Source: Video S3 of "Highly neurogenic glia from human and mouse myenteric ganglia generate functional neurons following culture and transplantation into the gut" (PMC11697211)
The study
The authors isolate fragments of myenteric ganglia from adult mouse and human gut, culture the cells as neurospheres and monolayers, and compare them with single cells from the intestinal muscle as a source of neurons for cell therapy.

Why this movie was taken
It is part of testing cells cultured from mouse myenteric ganglia. Cells come from BAF53b-Cre; GCaMP5-tdTomato mice, in which neurons express the calcium sensor GCaMP5 (brighter when calcium rises) and constitutive tdTomato. Cultures were grown on fibronectin for 10 days. Single panel; the signal is shown in pseudocolour on black, apparently GCaMP5. Stimulus: electric field stimulation through two parallel electrodes, described as a single 0.2 ms pulse of 40-80 V; its time in the movie is not given. The printed clock runs from 0 to 240 s. The white line above it lengthens between the first and last frames, so it seems to be a progress bar, not a scale bar. Spatial scale not stated for the movie.

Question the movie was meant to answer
Does the calcium signal in these cells change during the recording with electrical stimulation, and if so when, in which cells and for how long?

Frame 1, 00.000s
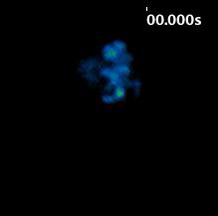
These are enteric neurons that grew in culture from fragments of adult mouse myenteric ganglia, and they sit here as one small cluster of touching, rounded cell bodies, somewhat like a miniature ganglion. BAF53b-Cre restricts GCaMP5 to cells that have taken on neuronal identity, so non-neuronal neighbours such as glia or progenitors could lie in the dark surroundings unseen.

In mature neurons, a brief field pulse depolarises the membrane. If enough voltage-gated sodium channels are present, the cell fires, calcium channels open and calcium enters the cytoplasm, where it binds GCaMP5 and raises its fluorescence. Pumps, exchangers and internal stores then clear it, usually within seconds to tens of seconds. The experiment therefore asks whether these cells have working excitability, beyond expressing a neuronal gene.

At time zero most of the cluster gives a low signal, consistent with resting calcium. Two spots stand out, one in a rounded soma at one end and a smaller one near the opposite end. They may hold more calcium, but more sensor or overlapping cells would look the same in a single frame. A fainter group beside the cluster may be out of focus or express less sensor. A short extension from the other side could be a neurite.

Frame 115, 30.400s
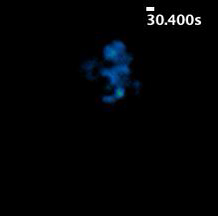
The neurons stay at rest through the first 30 seconds. No cell shows a calcium rise, so either the pulse has not yet come or it evoked nothing lasting more than a few seconds. Instead, GCaMP5 dims slowly and gradually throughout the cluster, the faint neighbouring group and the possible neurite.

Such a shared, gradual decline is most simply explained by photobleaching of the sensor under continuous illumination. A slow fall in resting calcium or a slight focus drift could also contribute, and GCaMP5 alone cannot separate them. A later response would therefore have to be judged against a sinking baseline.

The bright spot in the large soma has faded with the rest, while the small one at the opposite end remains clearly brightest. Its persistence argues against a passing calcium transient there and fits a cell with more sensor, a thicker overlap of cells or chronically high calcium, perhaps in a stressed cell.

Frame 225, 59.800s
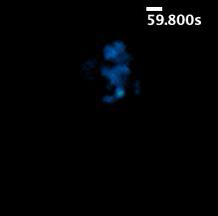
The neurons remain quiet for a second half-minute. No soma shows a sustained calcium rise and no wave passes from cell to cell, so the cluster shows neither an obvious response to the pulse nor strong spontaneous firing. Single action potentials could still go unseen, because they may admit too little calcium for GCaMP5 to report, or the signal may decay within a few seconds.

GCaMP5 keeps sinking slowly while the somata hold their shape and position, which still favours photobleaching over movement or cell damage. The neighbouring group and the possible neurite, faint from the start, have nearly dropped below detection; this need not mean those cells were lost.

The small bright spot now fades gradually too, yet stays the brightest. That fits a cell, or overlapping cells, with more sensor bleaching alongside the others. Steadily raised calcium remains possible, since calcium-bound sensor also bleaches.

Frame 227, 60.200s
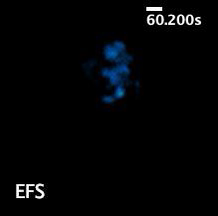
The neurons are now being stimulated: the EFS label appears between 59.8 and 60.2 seconds, placing the field pulse at about one minute. The first minute was therefore unstimulated baseline, so I correct my earlier suggestion that its quiet could mean a failed response to the pulse. The label also settles that this is the electrical recording, not the acetylcholine one.

No soma has yet raised its calcium visibly. GCaMP5 stays low across the cluster, and the slight differences, including in the small bright spot, are no larger than frame-to-frame flicker.

This does not yet count as a failure to respond. In excitable neurons, a spike and the opening of calcium channels take milliseconds, but calcium must build up in the soma and bind GCaMP5, which typically takes tenths of a second. The label also may not mark the pulse exactly, so this frame could precede it or fall just after. A directly evoked response should appear within the next second or so.

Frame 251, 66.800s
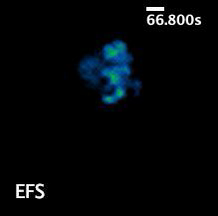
The neurons now respond: cytoplasmic calcium rises throughout the cluster after the EFS label and reverses the bleaching decline. GCaMP5 begins to brighten faintly within one to two seconds, is clearly up by about 63 seconds and is still climbing at 66.8, when the large soma has almost doubled. The start is close to simultaneous but not exact: the neighbouring group, most middle somata and the crescent-shaped soma begin about a second before the far middle soma and the possible neurite. A field reaching all cells at once fits, with cells differing in how soon they respond, but a lag of a second also leaves time for relay between cells.

This corrects my expectation of a response within about a second. In intact mouse myenteric ganglia, single shocks raise calcium with a half-rise near 50 ms (PMC8365335), so a ramp this slow is not one spike's calcium entry. Prolonged depolarisation or firing, or released transmitter triggering store release, could sustain it. Calcium leaking through membrane briefly permeabilised by the strong field is also possible. Focus drift is less likely, because outlines stay put while sharp and blurred cells brighten alike.

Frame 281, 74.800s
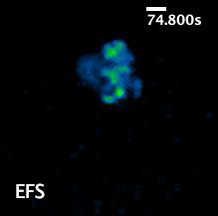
The neurons pass the peak of their calcium response and begin to recover. GCaMP5 climbs until about 71 to 72 seconds, eleven seconds after the EFS label, and then drops quickly: within about three seconds most somata give back roughly 15 to 30% of their gain, while staying well above the pre-stimulus level. Calcium removal by membrane pumps, exchangers and uptake into stores probably now outpaces entry and release.

Recovery differs between cells. The crescent-shaped soma and the smaller lobe of the large end group fall most. The neighbouring group peaks and falls together with them, so it takes part in the same response and is not a delayed follower. The small soma that was brightest at rest holds its signal or edges up, and the possible neurite is still brightening, so in these two calcium is cleared more slowly or continues to enter. The bright soma's rise also shows that its sensor was not saturated earlier.

The early decline argues against a large unsealed membrane leak, but brief permeabilisation followed by resealing remains possible. Bleaching is far too slow to explain it.

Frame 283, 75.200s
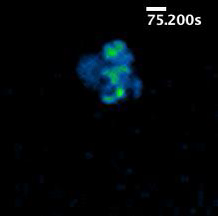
The neurons keep their raised calcium across this 0.4-second interval. GCaMP5 in the end group, the middle somata, the small bright soma, the neighbouring group and the possible neurite differs by no more than flicker. The quick drop that followed the peak has already slackened in most somata, so recovery seems to have two phases: a few seconds of fast removal, then a slower decline from a level still far above rest.

The EFS label disappears here, about 15 seconds after it appeared, but no cell changes visibly with it. The stated stimulus is a single 0.2 ms pulse, so the label probably just flags the stimulation period. If pulses were instead repeated throughout it, the slow ramp in calcium could reflect entry summed over many spikes, a possibility I should have included earlier. Even then, most somata began to dim around 71 to 72 seconds, before the label went, so the end of the marked period cannot have started their recovery. Clearance, falling excitability or inactivation of calcium channels could have, or pulses that stopped earlier than the label.

The coming seconds matter more: a renewed fast fall would hint that ongoing stimulation had been sustaining the signal, whereas a slow decline would fit clearance after an earlier trigger.

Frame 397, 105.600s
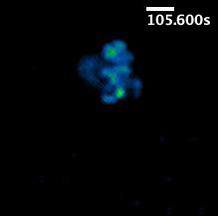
The neurons are in the slow phase of recovery: 45 seconds after the EFS label first appeared, calcium is still raised across the cluster. GCaMP5 slips down gradually in the large end group, the middle somata and the crescent-shaped soma beside the small bright one, without a sharp drop after the label went. Ongoing stimulation therefore probably was not holding the signal up, and clearance after an earlier trigger fits better.

The small bright soma loses least in proportion, about 14% in 30 seconds, and the crescent-shaped soma touching it most, about 30%, so they probably differ in clearance or continued entry. The neighbouring group dims by about a quarter, and there is too little visible background change to account for it. It and the possible neurite remain visible, unlike just before stimulation, which suggests that calcium has not returned to rest.

Before stimulation every soma lost 15 to 20% in 30 seconds, so bleaching alone could explain the present fall in the small bright soma and the large soma, where true calcium may be nearly on a plateau. The crescent falls faster than that and is probably still clearing calcium.

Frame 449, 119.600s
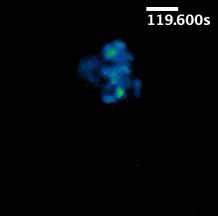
The neurons hold their calcium above the pre-stimulus level for another 14 seconds, so one minute after the EFS label appeared the response is still not over. GCaMP5 sinks by about 6 to 11% in all the somata, the small bright one included. The neighbouring group and possible neurite are still visible, which they scarcely were just before stimulation.

No soma shows a fresh rise beyond flicker, so nothing here suggests repeated bursts sustaining the plateau, although steady firing could blur into a constant signal. The decline matches the fading seen before stimulation, so bleaching may account for most of it. Weak clearance, balanced by low continuing entry or store release, would then be the likely state.

A long tail is not in itself abnormal for enteric neurons. In adult mouse colon, the calcium transients that accompany slow synaptic depolarisation after a train of pulses take one to five minutes to return to baseline (PMC9232139), whereas single shocks give transients that half-decay in about half a second (PMC8365335). A slow transmitter response could therefore explain this tail, as could immature calcium handling or mild stress from the field; GCaMP5 alone cannot tell these apart. The cells keep their outlines, with no sign of swelling or rupture.

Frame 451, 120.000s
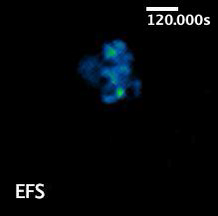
The neurons now receive a second stimulation: the EFS label returns at 120.0 seconds, about a minute after its first appearance. My earlier notes treated the recording as one stimulus followed by recovery, so the slow tail was really the interval between two stimulations.

No soma has responded yet. GCaMP5 in the end group, middle somata, small bright soma and neighbouring group differs only by flicker over these 0.4 seconds, as expected, since the first rise took one to two seconds to become visible.

This time the cells start from calcium that has probably not returned to rest. A second rise with a similar delay would tie the response to the field more firmly than a single coincidence could, and show that the cells remained responsive. A smaller rise could mean inactivated channels, partly emptied stores or bleached sensor. Repetition alone would not separate firing from brief membrane permeabilisation, because either could recur.

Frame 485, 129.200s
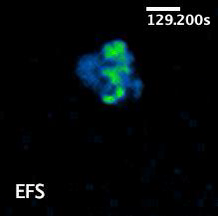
The neurons respond a second time: calcium climbs again across the cluster after the EFS label returns and is still rising nine seconds later. GCaMP5 is almost unchanged for the first two to three seconds, is clearly up by 124.8 and then ramps in the large end group, the middle somata and the crescent-shaped soma. Two slow, label-locked rises make spontaneous activity or chance drift unlikely. They also show that the cells stayed responsive and that bleaching left enough working sensor.

The cells join in a staggered order much like the first time. Most middle somata, the crescent and the smaller lobe of the end group lead, while the far middle soma, the small bright soma and the possible neurite follow one to two and a half seconds later. This could mean different excitability or distance from the source of a transmitter. The crescent-shaped soma, which had faded after the first stimulation, more than doubles, whereas the small bright soma beside it gains least of the somata. That soma may start with higher calcium and so have less range left. The neighbouring group roughly doubles, far more than the faint rise in background.

The repeated ramp suggests calcium accumulating through firing, transmitter signalling or store release, but brief permeabilisation remains possible without a sodium-channel block.

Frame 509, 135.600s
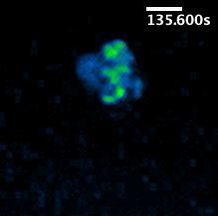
The neurons pass their second calcium peak and begin to recover, on nearly the same schedule as before. GCaMP5 tops out in most somata at about 131 to 132 seconds, 11 to 12 seconds after the EFS label returned, then drops fast by 133 to 135 seconds, most of all in the crescent-shaped soma and the smaller lobe of the large end group, which lose more than a third of their gain. The small bright soma again holds best, so this difference between cells is reproducible, probably reflecting slower clearance or more sensor.

The label goes between 135.0 and 135.6 seconds, after the fall began. As in the first round, recovery therefore starts before the marked period ends. Clearance overtaking a brief trigger, or firing and calcium entry waning during a train, would both fit; resealing of permeabilised membrane would too.

The background brightens while these somata dim, so their decline is real. The neighbouring group falls with them despite that haze, so it shares their response. The possible neurite peaks a few seconds later and has barely turned, as it did the first time.

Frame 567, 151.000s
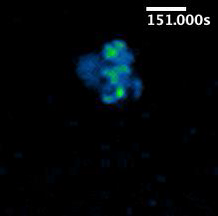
The neurons continue their second recovery, and calcium sinks slowly and without a break for the 15 seconds after the EFS label goes. GCaMP5 falls steadily in the middle somata, the crescent-shaped soma and the smaller lobe of the large end group. As after the first stimulation, the label's end brings no sudden drop in most cells, so clearance after an earlier trigger still fits better than ongoing drive.

The same cells lead and lag as before. The crescent loses about 30% of its signal, the smaller lobe and middle somata nearly 20%, the core of the large soma about 14% and the small bright soma about 11%. Repetition suggests stable differences between cells, probably in calcium clearance, store release or amount of sensor. Bleaching at the pre-stimulus rate would take roughly 8 to 9% in this time, enough for most of the small bright soma's loss but not the crescent's.

The neighbouring group dims as much as the middle somata. Visible haze clears too but is small by comparison, so at least part of that fall is probably calcium. It and the possible neurite remain visible, so calcium is probably still above rest.

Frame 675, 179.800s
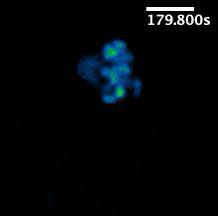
The neurons keep recovering from the second stimulation. Calcium drifts down for another 29 seconds without a sudden drop or fresh rise. GCaMP5 fades gradually in the middle somata and the smaller lobe of the large end group, by about a fifth, while the crescent-shaped soma loses its brighter patch by about 165 seconds and then changes more slowly.

The small bright soma and the core of the large soma dim too, by about 15 to 17%. That is the rate at which all somata faded before stimulation, so bleaching could account for these two, while the others probably still clear a little calcium.

The neighbouring group dims further but, like the possible neurite, remains visible a minute after the label returned. Calcium has probably still not reached its original resting level, although background changes limit that comparison. The absence of any spontaneous rise strengthens the link between the two earlier rises and the field. If the one-minute spacing continues, another stimulation would be due almost immediately.

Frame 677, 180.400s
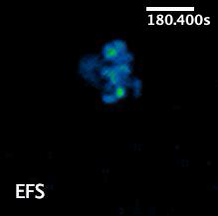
The neurons now receive a third stimulation: the EFS label returns between 179.8 and 180.4 seconds, which confirms the one-minute spacing. Calcium has not yet risen in any soma. GCaMP5 looks slightly lower in the smaller lobe of the large end group and in the middle somata, but this is within flicker or the tail of the slow decline. Silence this early is expected, since both earlier rises took one to three seconds to show.

The cells keep their outlines after two stimulations, with no sign of swelling or loss, so any membrane damage from the field has not been severe. If the same process is triggered again, calcium should climb within a few seconds and peak near 190. A weaker rise could reflect tiring excitability, partly emptied stores or bleached sensor. A higher signal that fails to recover would instead raise suspicion of accumulating injury.

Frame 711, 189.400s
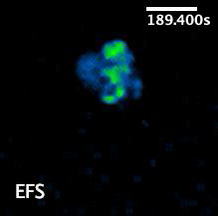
The neurons respond a third time. Calcium is nearly unchanged at 182 seconds, begins to rise by about 183.6, is clearly up by 184.6 and is still climbing at 189.4. This lag and ramp closely match the second response, so the cells recovered enough within a minute to repeat it, with no obvious slowing from exhausted stores or failing excitability.

GCaMP5 rises most in both lobes of the large end group, the middle somata and the crescent-shaped soma, while the small bright soma again gains least of the somata. The order also repeats: the core of the middle somata leads, and the small bright soma and possible neurite follow two to three seconds later. The neighbouring group brightens less in step with the main cluster, and rising background may contribute.

The crescent and small bright soma border a dark round area that has been there from the start. It could be a nucleus, since related GCaMP sensors stay out of neuronal nuclei (PMC5816811), which would make the two parts of one cell, or it could be an unlabelled cell between them. Their different timing favours separate cells. Repetition strengthens the link to stimulation, but firing, transmitter-driven release and brief permeabilisation remain possible.

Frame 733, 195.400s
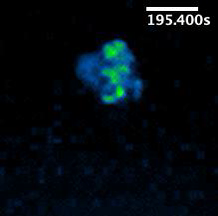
The neurons reach their third calcium peak and turn toward recovery, again before the marked stimulation ends. GCaMP5 is highest at about 191 to 192 seconds, 11 to 12 seconds after the label returned, at nearly the same level as the second peak. By 193 to 194 it is fading fast in both lobes of the large end group, the middle somata and the crescent. The label goes only between 194.8 and 195.4. A similar peak time in all three rounds suggests that the cells' own calcium handling, or a fixed pulse pattern within the marked period, sets the turnover.

The small bright region again holds best while the crescent loses nearly half its gain within four seconds. In one shared cytoplasm calcium would probably even out faster than that, so the two are more likely separate cells, although uneven sensor within one cell is not excluded.

The neighbouring group falls in step with the somata although the haze is rising, so its decline is real too; only the possible neurite stays near its peak. Renewed recovery argues against accumulating severe injury, though not against brief, resealing permeabilisation.

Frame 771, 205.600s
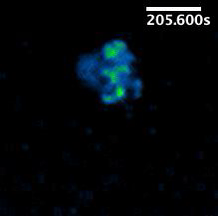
The neurons go through a third slow recovery, with calcium sinking gradually over the ten seconds after the EFS label went. GCaMP5 fades most in the crescent, by about a fifth, and by about 15% in both lobes of the large end group and the middle somata; the small bright region loses least, about 10%. As in the first two rounds, the crescent leads, the small bright region lags and most cells show no sudden drop at the label's end, so slow clearance, perhaps against some continuing entry or store release, remains the simplest reading. All the losses exceed what bleaching took in ten seconds before stimulation.

Background haze clears over the same seconds, so part of the fall, especially in the neighbouring group, may not be calcium. The uneven loss between somata suggests that they also clear calcium at different rates. The haze has now swelled late in a stimulation and then cleared more than once; it could be out-of-focus light from responding cells or processes, or an optical effect of stimulation.

The neighbouring group and possible neurite stay visible, so calcium probably remains above rest.

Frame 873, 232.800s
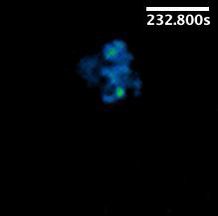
The neurons keep recovering from the third stimulation: calcium drifts down for another 27 seconds with no sudden drop and no spontaneous rise. GCaMP5 loses the crescent's bright patch by about 210 seconds, then fades in the middle somata and the smaller lobe by about a third. The core of the large soma follows a little more slowly, and the small bright region dims least, by about a quarter. This is steeper than the same stage of the second recovery, and about twice the pre-stimulus fading, so bleaching alone cannot explain it. Calcium is probably being cleared more completely this time, and the uneven loss again points to differences in calcium handling or sensor content.

Most visible haze is gone by about 220 seconds, yet the somata continue to dim, so haze alone cannot explain the later fall, although residual background could lie below the display floor. The neighbouring group and possible neurite are now faint and patchy; this probably reflects signal nearing detection rather than degeneration. Their calcium may be close to rest, but bleaching prevents a firm comparison.

The dark round area keeps the same outline, bordered by sensor on one side and open toward the neighbouring group, so it does not settle whether this is a nucleus or an unlabelled cell.

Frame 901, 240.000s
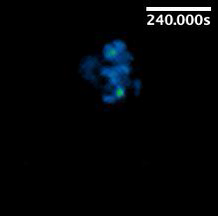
The neurons end the recording still recovering, with no new calcium event. Over these last seven seconds GCaMP5 falls a further 6 to 13% across the somata, with no sign of a plateau, while the small bright region stays brightest. No fourth EFS label has appeared by 240 seconds.

Across the movie, calcium rose in most of the cluster after each of three label onsets, began within about one to four seconds and peaked after roughly 11 to 12 in most somata, slightly later in the small bright region and the possible neurite. It then fell quickly for about three seconds and slowly over the rest of the minute. No comparable rise came without stimulation. The cells are therefore repeatably responsive to the field, and the neighbouring group and possible neurite, still visible, suggest incomplete return to rest. Whether action potentials drive this remains open without a sodium-channel or calcium-entry block.

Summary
Enteric neurons expressing GCaMP5 form a small, ganglion-like cluster. When a field depolarises excitable neurons, spikes can open calcium channels, calcium enters, and pumps, exchangers and stores then remove it. For the first 60 s these cells stayed quiet while GCaMP5 dimmed by about a third, by a similar fraction in every soma, as bleaching would do. EFS labels then appeared at about 60, 120 and 180 s and lasted roughly 15 s each.

After each onset, calcium began to rise within about one to four seconds, ramped up, and peaked in most somata at about 71–72, 131–132 and 191–192 s. The cells joined in a similar staggered order each time, spread over one to three seconds. Recovery had two phases: a fast fall over about three seconds, starting before the label disappeared, then a slow decline for the rest of the minute. The crescent-shaped region and the smaller lobe of the end group rose and fell most; the small bright region changed least in proportion. The neighbouring group followed the main cluster, while the possible neurite lagged. The cells kept their outlines throughout. The cluster is therefore repeatably responsive to the field. The slow ramp could come from repeated firing, transmitter-driven store release or brief membrane permeabilisation, which this recording cannot separate.

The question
Yes, calcium changes with stimulation, and the movie shows this clearly for the cluster as a whole. The quiet baseline (0–59.8 s) and three label-locked rises (clear by 66.8, 129.2 and 189.4 s) are the main evidence. Recovery begins before the label goes (74.8, 135.6, 195.4 s), but a slow tail lasts tens of seconds, until the next stimulus or the end of the movie (119.6, 179.8, 240 s).

It answers "which cells" and "how long" only partly. Cell borders are uncertain, haze overlaps the faint neighbouring group, and bleaching obscures the return to rest. The exact pulse times are not shown, and nothing here proves that action potentials cause the rises. The study's tetrodotoxin movie uses acetylcholine, not the field, so it does not settle this.

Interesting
1. Calcium ramps for about eleven seconds, although the stated stimulus is one 0.2 ms pulse. The sensor does not set this pace: in the study's acetylcholine movie, similar cells reach half their rise about two seconds after the label. Single shocks in intact myenteric ganglia give transients with half-rise near 50 ms (PMC8365335). A pulse train, slow transmitter signalling, store release or permeabilisation could explain the ramp. In other cell types one 100 µs pulse above a threshold field raised calcium (PMC5638809). I am confident of the ramp, not its cause. Stimulus timestamps, tetrodotoxin, calcium-free medium, store depletion and a membrane-impermeant dye would separate these.

2. Residual calcium may carry over between rounds. The middle somata and large soma core are brighter at 180.4 s than at 0 s, despite presumed bleaching, and at 240 s the cluster is near its starting brightness. A long tail need not mean damage: transients tied to slow synaptic depolarisation in mouse colon take one to five minutes to end (PMC9232139). The third tail falls about twice as fast as baseline bleaching, so cells were then still clearing calcium. Confidence is moderate, because focus or background could contribute. A ratio to tdTomato, unstimulated controls and longer recovery would test it.

3. The small bright region gains and loses least in proportion in all three rounds and rises later than its neighbour, the crescent, in the second and third. It could have high resting calcium, slow clearance or more sensor. The pattern is fairly secure, its cause is not. The difference in timing makes one shared cell less likely. Raw intensities, tdTomato and ionomycin calibration would help, and confocal stacks would show whether it and the crescent are one cell.

